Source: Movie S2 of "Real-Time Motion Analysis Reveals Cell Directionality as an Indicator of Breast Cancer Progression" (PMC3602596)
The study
The authors compare the migration of human breast cell lines from the MCF10A progression series (M1 to M4, from non-transformed to invasive), using end-point assays and time-lapse imaging with particle image velocimetry, under basal conditions and with EGF or LPA.

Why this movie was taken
It is the basal (control) recording for M2, the label in the frame. M2 is MCF10At.1k, a Ras-transformed, premalignant line derived from MCF10A mammary epithelial cells. Cells were grown overnight in a culture insert on collagen IV-coated glass, serum-starved for 5 h, then filmed with the insert removed, in medium with 0.1% horse serum and no added EGF or LPA. This leaves a cell sheet with an edge facing cell-free open space. Single panel, phase contrast, 10× objective; no fluorescent marker, grey levels only. One image every 2 min for 12 h (360 frames). Scale bar 100 µm.

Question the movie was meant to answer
How do the cells at the edge and deeper in the sheet behave over time when open space is available, in terms of speed, direction and coordination?

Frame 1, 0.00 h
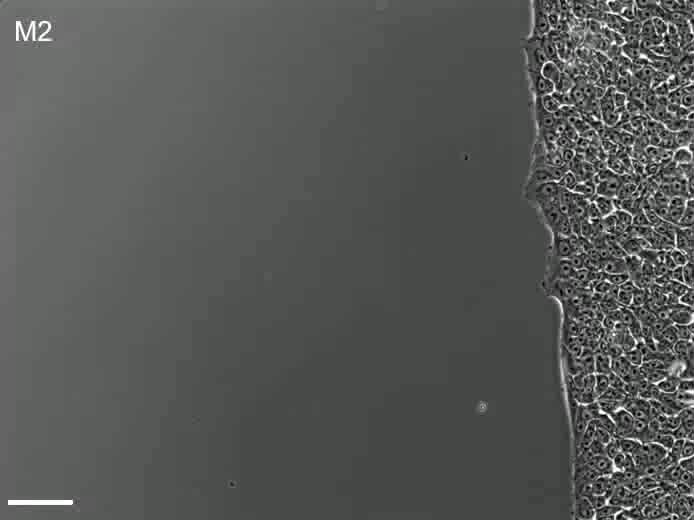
The system is a sheet of premalignant mammary epithelial cells that has just gained a free edge. In epithelia like this, cadherin junctions couple neighbours mechanically, while integrins grip the matrix, here collagen IV. Cells facing open space can lose contact restraint, polarise and extend Rac- and Arp2/3-driven lamellipodia. Their traction pulls on followers through the junctions, and followers may also crawl on their own. M2 cells carry activated Ras, which feeds the ERK and PI3K pathways that EGF normally drives, so this recording in low serum without added EGF or LPA asks how much directed, coordinated movement they produce with little external stimulation.

At the start the sheet is confluent and tightly packed: cells form a cobblestone of small polygons with single nuclei and prominent nucleoli, and their phase-bright borders suggest thick, crowded cells with little room to spread. Most of the margin is still smooth and steep, with a bright rim, as expected where the insert wall confined it. At a few places along the margin, edge cells already put out thin, flat protrusions, so spreading has probably begun locally. No migrating cells occupy the open substrate. Speed and coordination cannot be judged from one frame.

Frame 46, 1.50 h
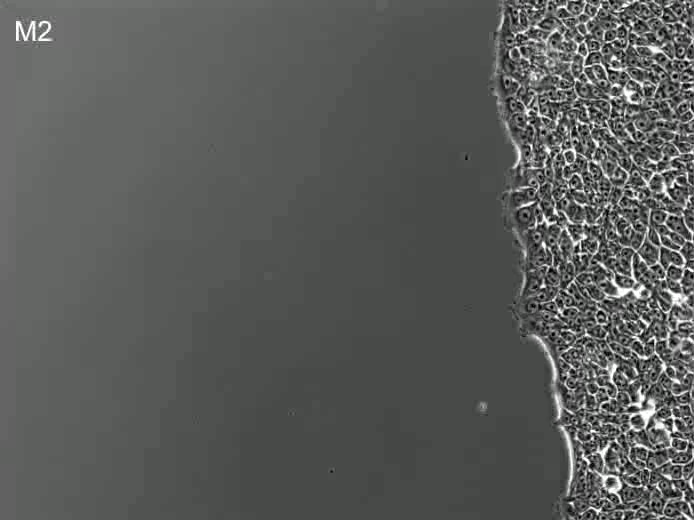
The sheet has started to move into the open space as a connected layer, but the early flow comes largely from behind the edge. Over the upper and middle margin, edge cells advance roughly 40-55 µm, slowly at first and faster in the second half; the lower margin gains only about 15 µm. Behind most of the margin, cells 100-200 µm back move outward faster than the edge itself. Those near the edge also slide along it toward the lagging lower end at about 30 µm/h, as fast as they move outward, while a particle on the open substrate stays put.

In many other epithelia, motility starts at the free edge and spreads backward (PMC7235313). Here, release of crowding pressure, or movement already under way in the confined sheet, explains the start better than leaders pulling alone. Thin, ruffled lamellipodia do appear where the margin progresses, so edge cells probably grip collagen there. The lagging stretch keeps its thick rim and bows inward while cells crowd toward it; a contractile actomyosin cable could resist them, though actin is not labelled.

Irregular phase-bright patches deeper in suggest cells rounding up or thickening as they crowd. No cell breaks away. Ras signalling, residual serum or loss of confinement could all sustain this early movement.

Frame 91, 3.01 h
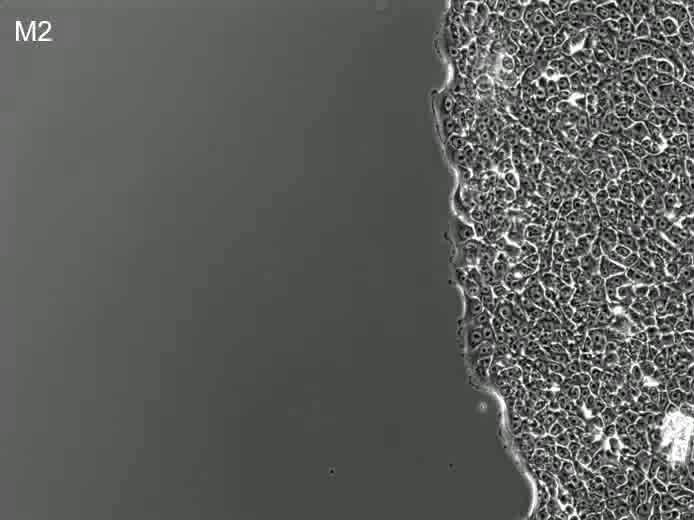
The sheet is now moving as a coherent body, and its edge has caught up with the cells behind it. Most of the front has advanced about three to four cell diameters, faster toward the end, and cells from the edge to beyond 200 µm back share nearly the same outward speed, about 60 µm/h. A textured group behind the upper edge travels as far as the nearby front, and a phase-bright cluster (probably shed cells or debris riding on the sheet) enters from the rear and moves toward the margin.

The motion is clearly oblique. Near the edge, cells also drift toward the lower end of the margin at about a third of their outward speed; at the lagging lower margin this sideways flow at first exceeds the outward movement, then weakens. Particles on the open substrate stay put. Cells thus appear to be fed sideways into the lagging stretch, which now advances despite its thick rim, so any actin cable there does not block movement.

Matched speed argues against leaders simply stretching passive followers. Junctional pulling, followers' own crawling and release of crowding pressure remain possible. Flatter protrusive cells alternate with bright-rimmed notches, giving a scalloped but unbroken front.

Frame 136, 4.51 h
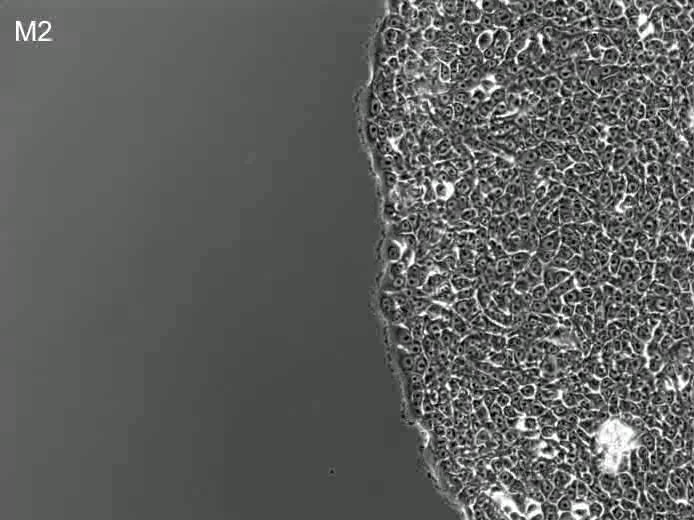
The sheet has settled into steady collective migration, and its front is becoming more uniform. The upper edge advances about four cell diameters at a nearly constant rate, so the earlier acceleration has levelled off. The lagging lower stretch gains most: its inward bow fills in and its thick rim largely gives way to thin lamellipodia, so more edge cells are probably gripping collagen and pulling.

The phase-bright cluster deep in the sheet covers roughly 80% of the front's distance, and the textured group nearer the edge about 90%, both still drifting obliquely. This slight lag toward the rear, with no gaps opening, suggests cells spread a little as they advance, although most displacement is shared. It fits junctional pulling combined with followers' own crawling, without separating them.

An edge cell rounds up by 3.28 h, becomes a rounded pair by 3.51 h, then flattens back in, probably a division. The front keeps moving and stays unbroken, so division alone need not release cells.

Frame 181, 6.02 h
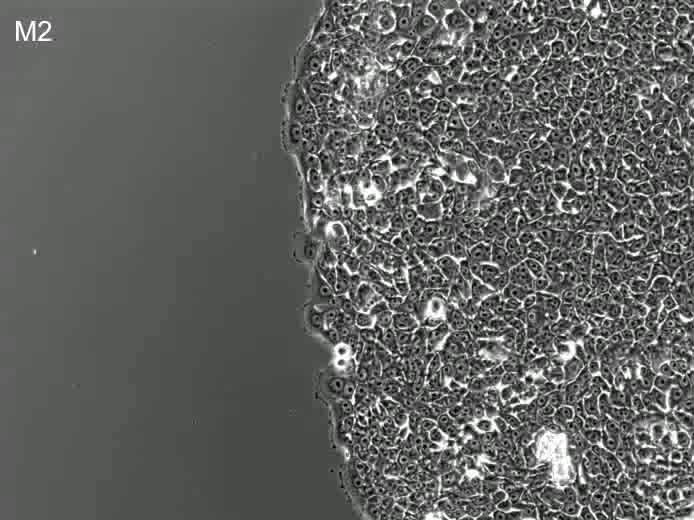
The sheet sustains its collective migration: the upper front advances about four cell diameters at a nearly constant rate, and the lowest stretch, once the laggard, gains most. Edge lamellipodia now reach a particle on the open substrate that has not moved, so this is true cell displacement. The deep phase-bright cluster again covers about 80% of the upper front's distance and the textured group nearly 90%, so motion remains shared, with slight stretching, and nothing detaches.

The earlier trend toward a uniform front has not lasted along the middle and lower margin, where broad protrusive cells again alternate with notches. In one notch an edge cell rounds up by 5.75 h and is a rounded pair by 6.02 h, probably a division; its retracted edge may be deepening the notch locally.

An oblique chain of phase-bright patches forms between deeper cells from about 5.5 h. Neighbours moving unequally may be straining their contacts there, but no open gap appears.

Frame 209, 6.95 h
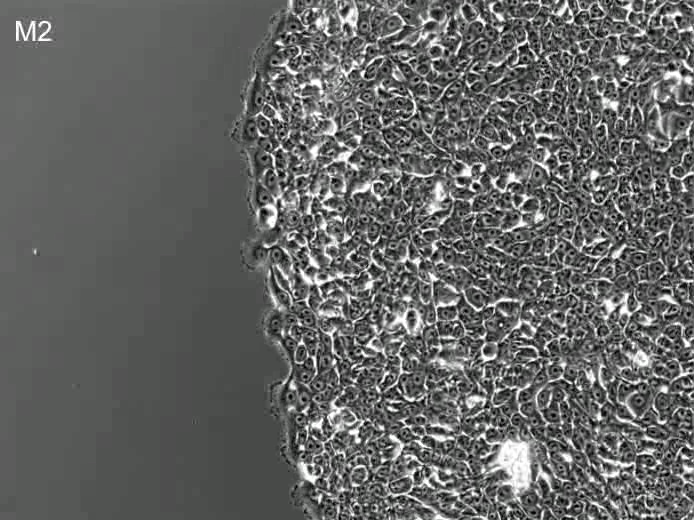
The sheet keeps migrating as one connected body: the front advances about two and a half cell diameters in under an hour, close to its earlier rate. The deep phase-bright cluster still covers roughly 80% of that distance and drifts slightly along the margin, so followers still share most of the motion.

The rounded pair at the edge flattens back in by 6.18 h, which supports division with rapid re-adhesion to collagen. A notch nonetheless remains there at the end, so mitotic retraction probably isn't its main cause. Ruffled protrusive cells still flank concave stretches, and an elongated cell lies along one of these just below a protrusion. Uneven edge traction, perhaps with tension along the margin, could maintain this scalloping.

The oblique chain of phase-bright patches largely fades by 6.48 h without opening a gap. Strained or rounded cells there probably re-spread and kept their contacts, while similar patches become more evident behind the middle margin. No cell detaches.

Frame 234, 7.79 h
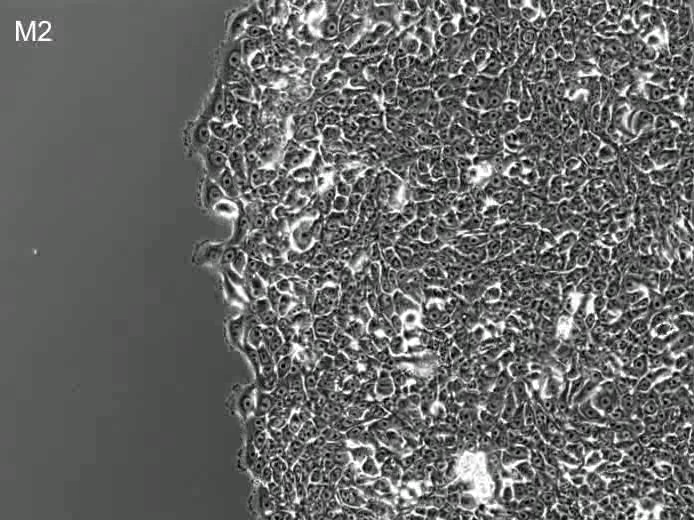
The sheet keeps migrating collectively at a nearly constant rate. Upper, middle and lower protrusive cells all advance about two and a half cell diameters, so the lower margin no longer lags. The deep phase-bright cluster, about 360 µm behind the lower edge, covers more than nine tenths of that distance with a small drift along the margin, so almost all the motion is now shared far behind the edge and the sheet hardly stretches between them.

One edge cell in the middle margin loses its spread shape. Already hooked, with a thick, bright rim, it contracts into a compact body by 7.79 h while the notch beside it deepens, because its base advances less than the protrusions flanking it. The cell may be entering mitosis or retracting after losing grip on collagen; no daughters are visible yet. The neighbours stay joined behind the notch, so the front remains continuous.

Inside the sheet, a cell rounds up by 7.09 h, resembles a doublet by 7.22 h and blends back in by 7.52 h, probably a division. Another rounds nearby by 7.79 h. Followers thus seem to divide while being carried forward, without opening gaps.

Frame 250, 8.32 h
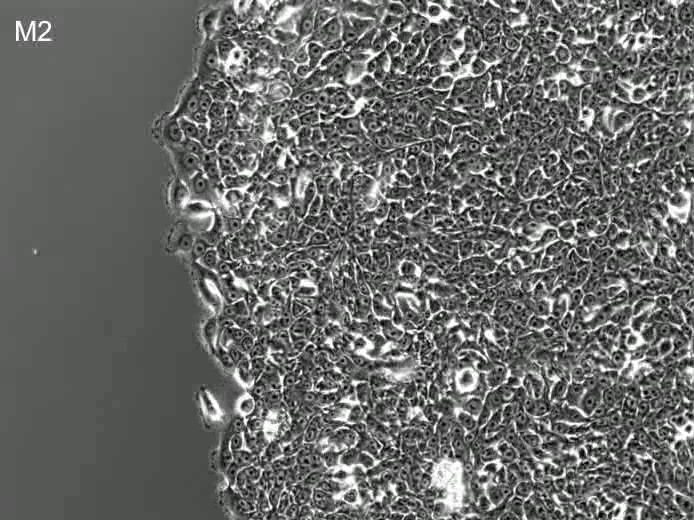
Cohesion weakens at one point on the otherwise connected front. At the lower margin a pocket opens between a protrusive edge cell and the follower behind it: their contact brightens by about 8.06 h, the pocket widens as the follower rounds up by 8.19 h, the leader's upper arm lets go by 8.26 h, and by 8.32 h the leader is a narrow, phase-bright body ahead of the sheet. Its lower end stays within a few micrometres of the neighbouring edge cell with ruffled material between them, so the separation may be incomplete. Continued leader traction, the follower's loss of spreading, or both may have opened the contact. One event does not show that M2 cells disperse.

Elsewhere the front advances nearly two cell diameters at about its earlier rate, and the deep phase-bright cluster covers about 80% of that, so most motion remains shared.

In the middle notch, the compact cell stretches beside a bright arc as the flanking protrusions converge. No daughters are resolved yet, so retraction and approaching mitosis both remain possible. Other cells round up inside the sheet without opening gaps.

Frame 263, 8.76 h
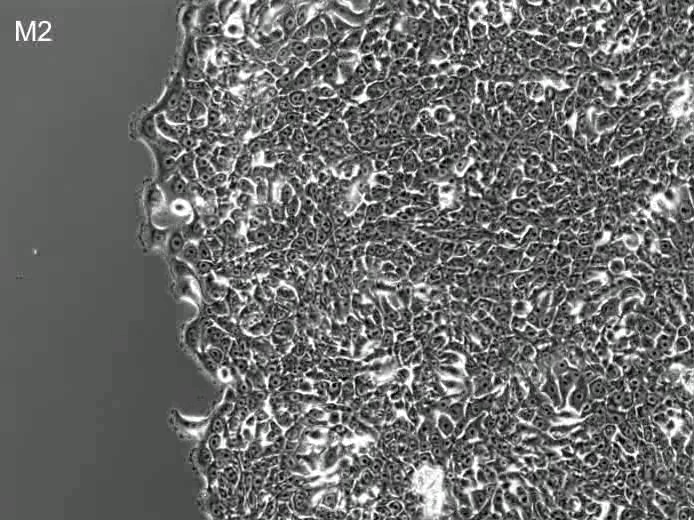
The lower front regains firm contact with the leader that pulled away at 8.32 h. The leader shortens into a teardrop pointing back toward the sheet by 8.56 h, then lies as a crescent with its rear end against the advancing margin by 8.69 h. Its lower end had never moved far from the neighbouring edge cell, so the sheet probably caught up as the leader lost traction; renewed cadherin adhesion is plausible but not visible. Any detachment was therefore brief.

The rounded follower looks like a doublet by 8.46 h and flattens into the edge by 8.69 h. Its rounding was therefore probably mitosis, rather than simple recoil, and may have weakened the leader's rear contact. A neighbouring edge cell then rounds up. Two interior cells also form doublets near 8.4 h and lose their rounded shapes without opening gaps.

The middle notch's stretched cell rounds again while flanking protrusions close around a small bare patch ahead of it. Elsewhere, the front advances over one cell diameter, with the deep cluster still covering roughly 80% of the upper front's distance, so local weakening barely disturbs collective motion.

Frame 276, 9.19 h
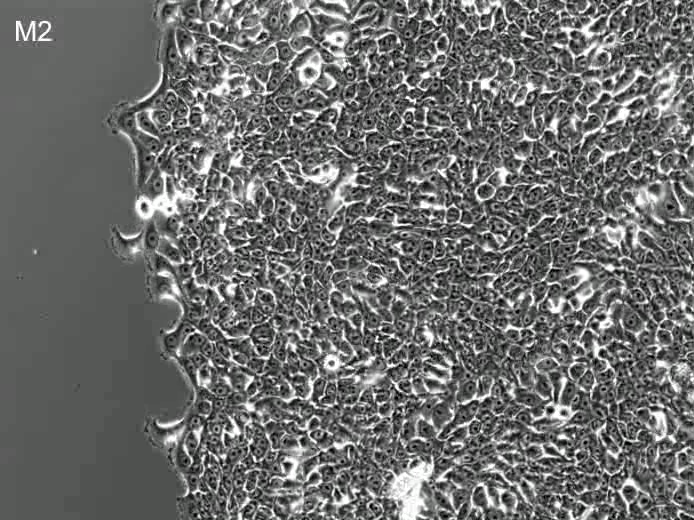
The sheet keeps advancing just over one cell diameter, and the deep cluster moves as far as the front, so the body of the sheet is not falling behind while individual edge cells lose and change their grip. In the middle notch, the rounded cell becomes a doublet by 8.96 h, so it was probably dividing.

Next to this doublet, a protrusive edge cell narrows to a teardrop by 9.13 h and is round by 9.19 h, having entered mitosis or lost traction. The bare patch opens outward again, and the protrusive cell on its other side becomes a crescent joined to the sheet by a narrow neck. The lower rounded edge cell elongates and flattens back in, with no daughters resolved.

The upper leader sharpens to a point between smooth concave margins, as expected if edge tension pulls between a few strong adhesions. Deeper in, another doublet forms by 9.06 h without opening a gap.

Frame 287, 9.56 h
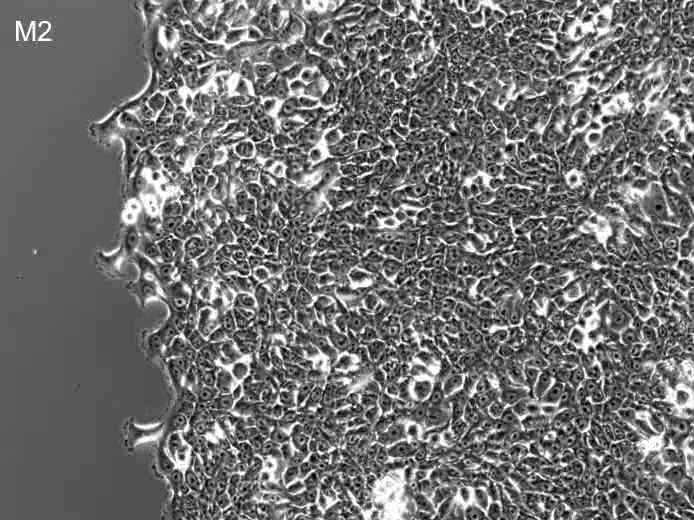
Division is now the main source of local disturbance at the margin, while the sheet keeps migrating about one cell diameter. The edge cell that rounded beside the middle-notch doublet stays a compact sphere until 9.43 h, then becomes two touching bodies by 9.49-9.56 h. It was therefore probably entering mitosis at 9.19 h, rather than simply losing traction. Several bright, rounded cells are packed just behind it, probably including the earlier doublet's daughters, so re-adhesion there seems slower than the quick flattening after earlier edge divisions. Crowding and poor access to collagen could delay it.

Behind the upper front, a large rounded cell becomes a doublet by 9.33 h and then two broader cells by 9.56 h, while neighbours remain in contact.

The lower leader stretches into a spool between its front lamellipodium and a bright rear contact, as expected if traction opposes junctional pull. It stays attached. The deep cluster moves a distance comparable to the front, so these divisions have not visibly interrupted collective motion.

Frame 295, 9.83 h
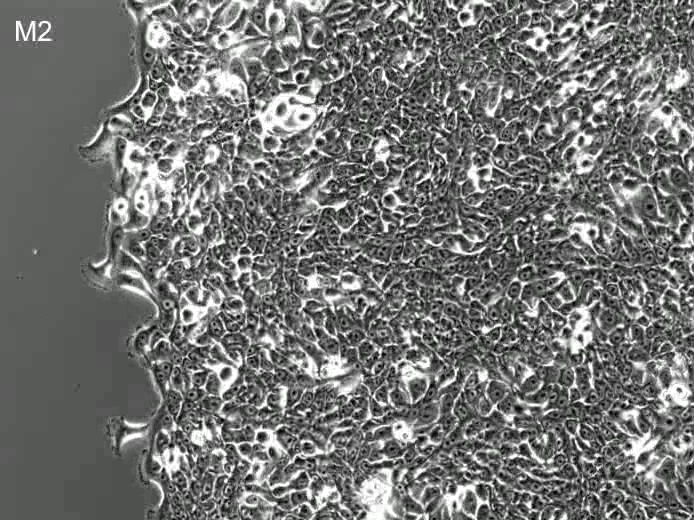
A small group of follower cells abruptly loses its spread shape, while the sheet around them keeps moving. Behind the upper front, neighbouring cells brighten at two contacts by about 9.66 h, turn irregular and phase-bright together at 9.69-9.73 h, and compact by 9.83 h into a thick cluster in which individual bodies are still visible. A change shared by neighbours within minutes fits contractile recoil after lost grip on collagen or a broken contact. One of them, however, is already a round body with a bright halo and a pale strip beside it, so mitotic rounding could contribute. No clear bare gap is resolved, so surrounding cells probably still hold the sheet together.

At the middle margin, the bright doublet and its packed neighbours dim and broaden from about 9.79 h, so delayed re-spreading has probably begun. Below them, the hooked edge cell stretches into a spindle along the margin and the notch opens into a smoother arc, as expected under edge tension.

The lower leader stays tethered as its lamellipodium advances about one cell diameter. A deeper follower rounds and becomes a doublet by 9.83 h, probably dividing in transit.

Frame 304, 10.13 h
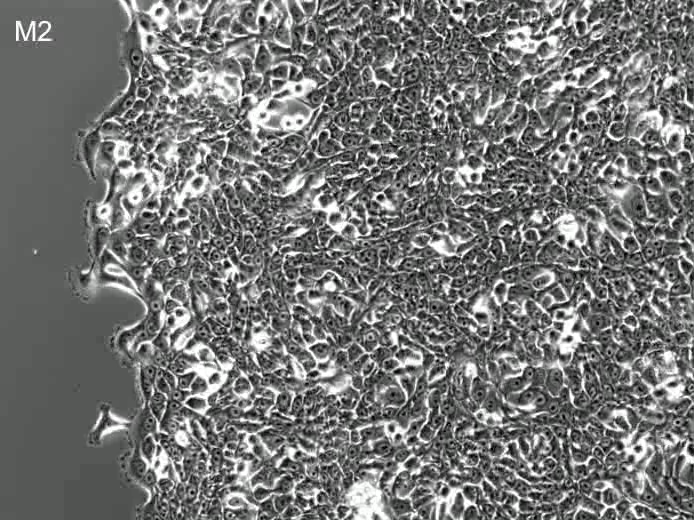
The disturbance behind the upper front now looks like a local opening in the sheet, and cell division is part of it. The compacted bodies there part from about 9.9 h around a smooth patch, as featureless as the open substrate by 10.13 h. A rounded cell inside the patch becomes a doublet at about 10.03 h, and another just below it at about 9.86 h, so at least some of the rounding was probably mitotic. Mitotic de-adhesion plus recoil of neighbours could expose collagen, though a thin cell or fluid-filled blister could look similar. In MCF10A cells, oncogenic Ras is known to break the retraction fibres that anchor dividing cells (PMC7614879); whether that happens here is not visible. Neighbours still enclose the patch and carry it forward, so the failure stays contained.

The upper leader's pointed tip spreads along the margin as the edge above catches up, so its traction is probably now less focused. In contrast, protrusions flanking the lower-middle notch advance about one cell diameter while its base lags, deepening it again. The lower leader's bright rear narrows into a thin tether, apparently still attached.

Just behind this notch, a rounded follower resembles a doublet from about 10.03 h, probably dividing. Deeper cells continue to drift toward the front.

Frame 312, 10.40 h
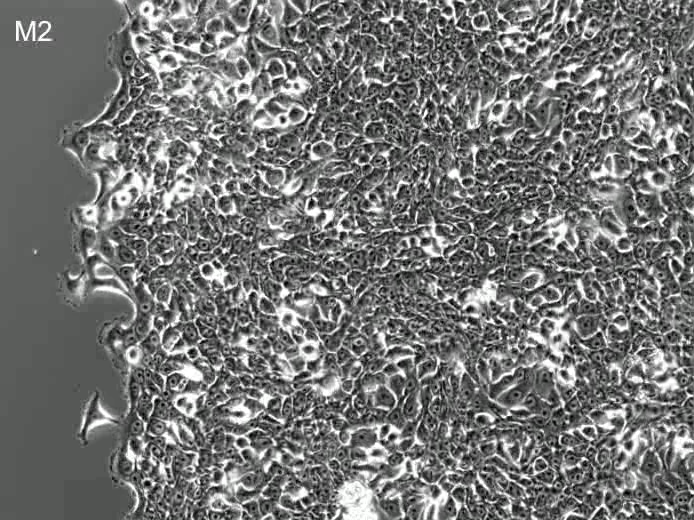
The sheet is closing its internal opening while the connected front advances a little under one cell diameter. Behind the upper front, the smooth patch shrinks from about 10.16 h as the likely daughters of the cell that divided inside it broaden and cells on its leading border spread back into it; by 10.40 h several bright-bordered, still partly rounded cells fill most of it. A rounded cell at its upper rim also becomes a doublet by about 10.23 h, probably another division. The patch's rear border moves forward more than its front border, so followers probably help by crawling or being pushed in; a collapsing blister would look similar. Closure thus seems to combine post-mitotic re-spreading with inward movement of neighbours, and the failure has stayed local.

Behind the lower-middle front, the large phase-bright patch breaks up after about 10.30 h, leaving smaller remnants and no bare gap, so strained cells there probably re-spread and restored close contact.

The upper leader sharpens again between concave margins, suggesting refocused traction. The lower leader flattens along its front but stays tethered. Below the notch, an edge cell rounds up from about 10.26 h, entering mitosis or losing grip; no daughters are visible. A follower doublet appears by 10.36 h, probably from division, while deeper cells keep moving toward the edge.

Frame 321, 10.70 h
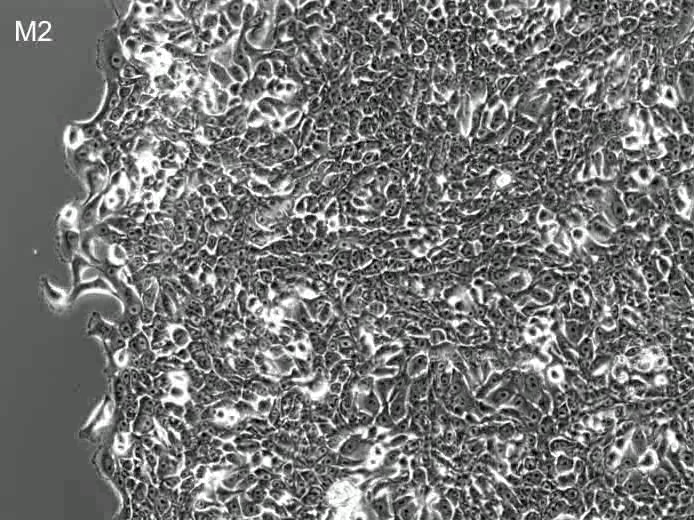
The sheet keeps moving as one body, just under a cell diameter, with the deep cluster nearly matching the main margin, while individual leaders gain and lose grip. The upper leader holds its point until about 10.60 h, then retracts and is a compact, rounded body by 10.70 h. Lost adhesion or mitotic entry could explain this; no daughters are visible. Its neighbours remain joined, so the margin does not seem to depend on this single leader.

The lower leader's front hardly moves, while the sheet closes on it and replaces the narrow tether with broader contact. Recapture here thus comes mainly from follower advance. In contrast, the hooked middle leader pulls ahead on a thin neck, leaving deep arcs behind it, as expected if traction opposes edge tension.

Behind the upper front, the closed opening stays filled and its cells look less rounded, supporting durable repair. The follower doublet near the middle margin flattens back in from about 10.50 h, consistent with division, and a deep phase-bright patch disperses without a gap.

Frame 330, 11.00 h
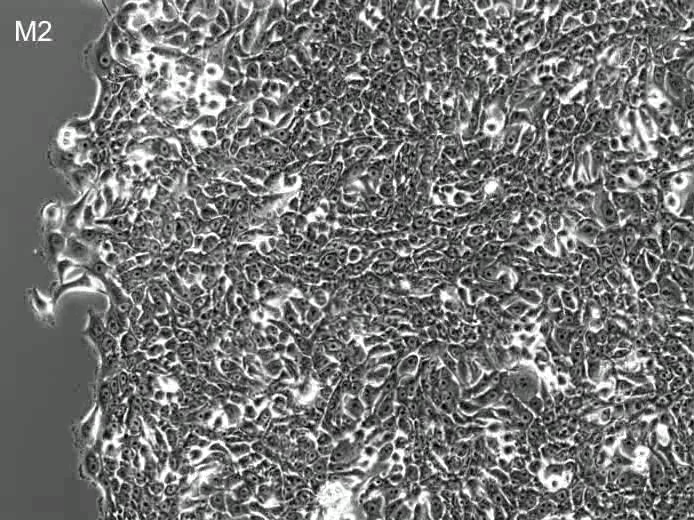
Edge cells divide and re-spread while the sheet keeps migrating, just under a cell diameter on average. The upper leader, already compact at 10.70 h, stays rounded and looks like a doublet by 11.00 h, so its retraction was probably mitotic entry rather than lost adhesion. Its neighbours stay joined and keep advancing around it. Just behind the middle margin, a rounded cell looks like a doublet by about 10.80 h and has mostly flattened by 11.00 h, another probable division. By contrast, the edge cell that rounded below the notch re-spreads by about 10.90 h with no daughters resolved, so temporary loss of grip remains possible.

The hooked leader advances nearly as far as the margin around it. Its neck and the concave arc behind it persist, as expected if traction and edge tension roughly balance. The lower leader is almost level with the edge, so followers have largely recaptured it.

Behind the upper front, more neighbouring cells turn phase-bright and rounded together, suggesting renewed local loss of spreading, but no gap is resolved. The deep cluster still moves obliquely toward the edge.

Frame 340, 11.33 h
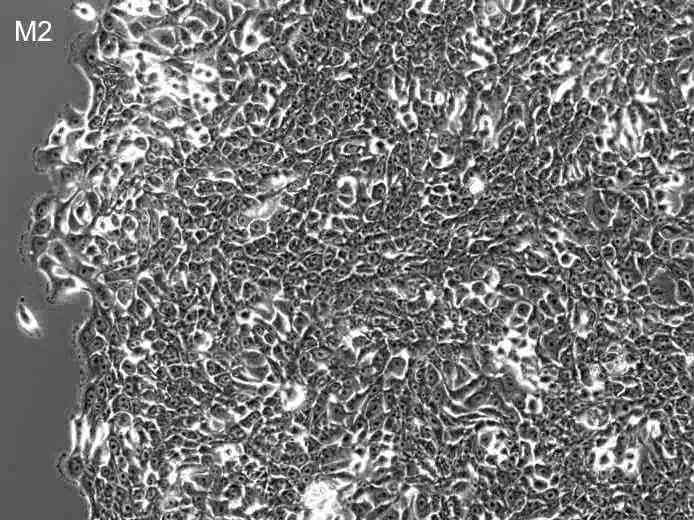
Cohesion fails again at the front: the hooked leader breaks away while the sheet behind it keeps moving. Its neck thins until about 11.13 h, and by 11.16 h open substrate separates it from the margin. The stump shows no fast recoil: it shortens by less than 10 µm over several minutes, then spreads a thin lamella by 11.33 h, so the neck probably carried little stored tension when it parted. The freed cell compacts into a spindle and moves obliquely ahead and along the margin, so it probably still grips collagen. Unlike the earlier leader, it remains clearly separate at 11.33 h, though the sheet may yet recapture it.

A second edge cell comes into view ahead of the upper margin from about 11.06 h, compact and bright, and meets the sheet only at its rear. The upper leader's doublet separates and flattens into protrusive edge cells, supporting division with quick re-adhesion. At the lower margin, several neighbouring cells become thick, parallel spindles from about 11.10 h, probably through local contraction or crowding; they stay attached.

The deep cluster again advances nearly as far as the margin, just under a cell diameter, so losing one leader does not visibly slow the followers.

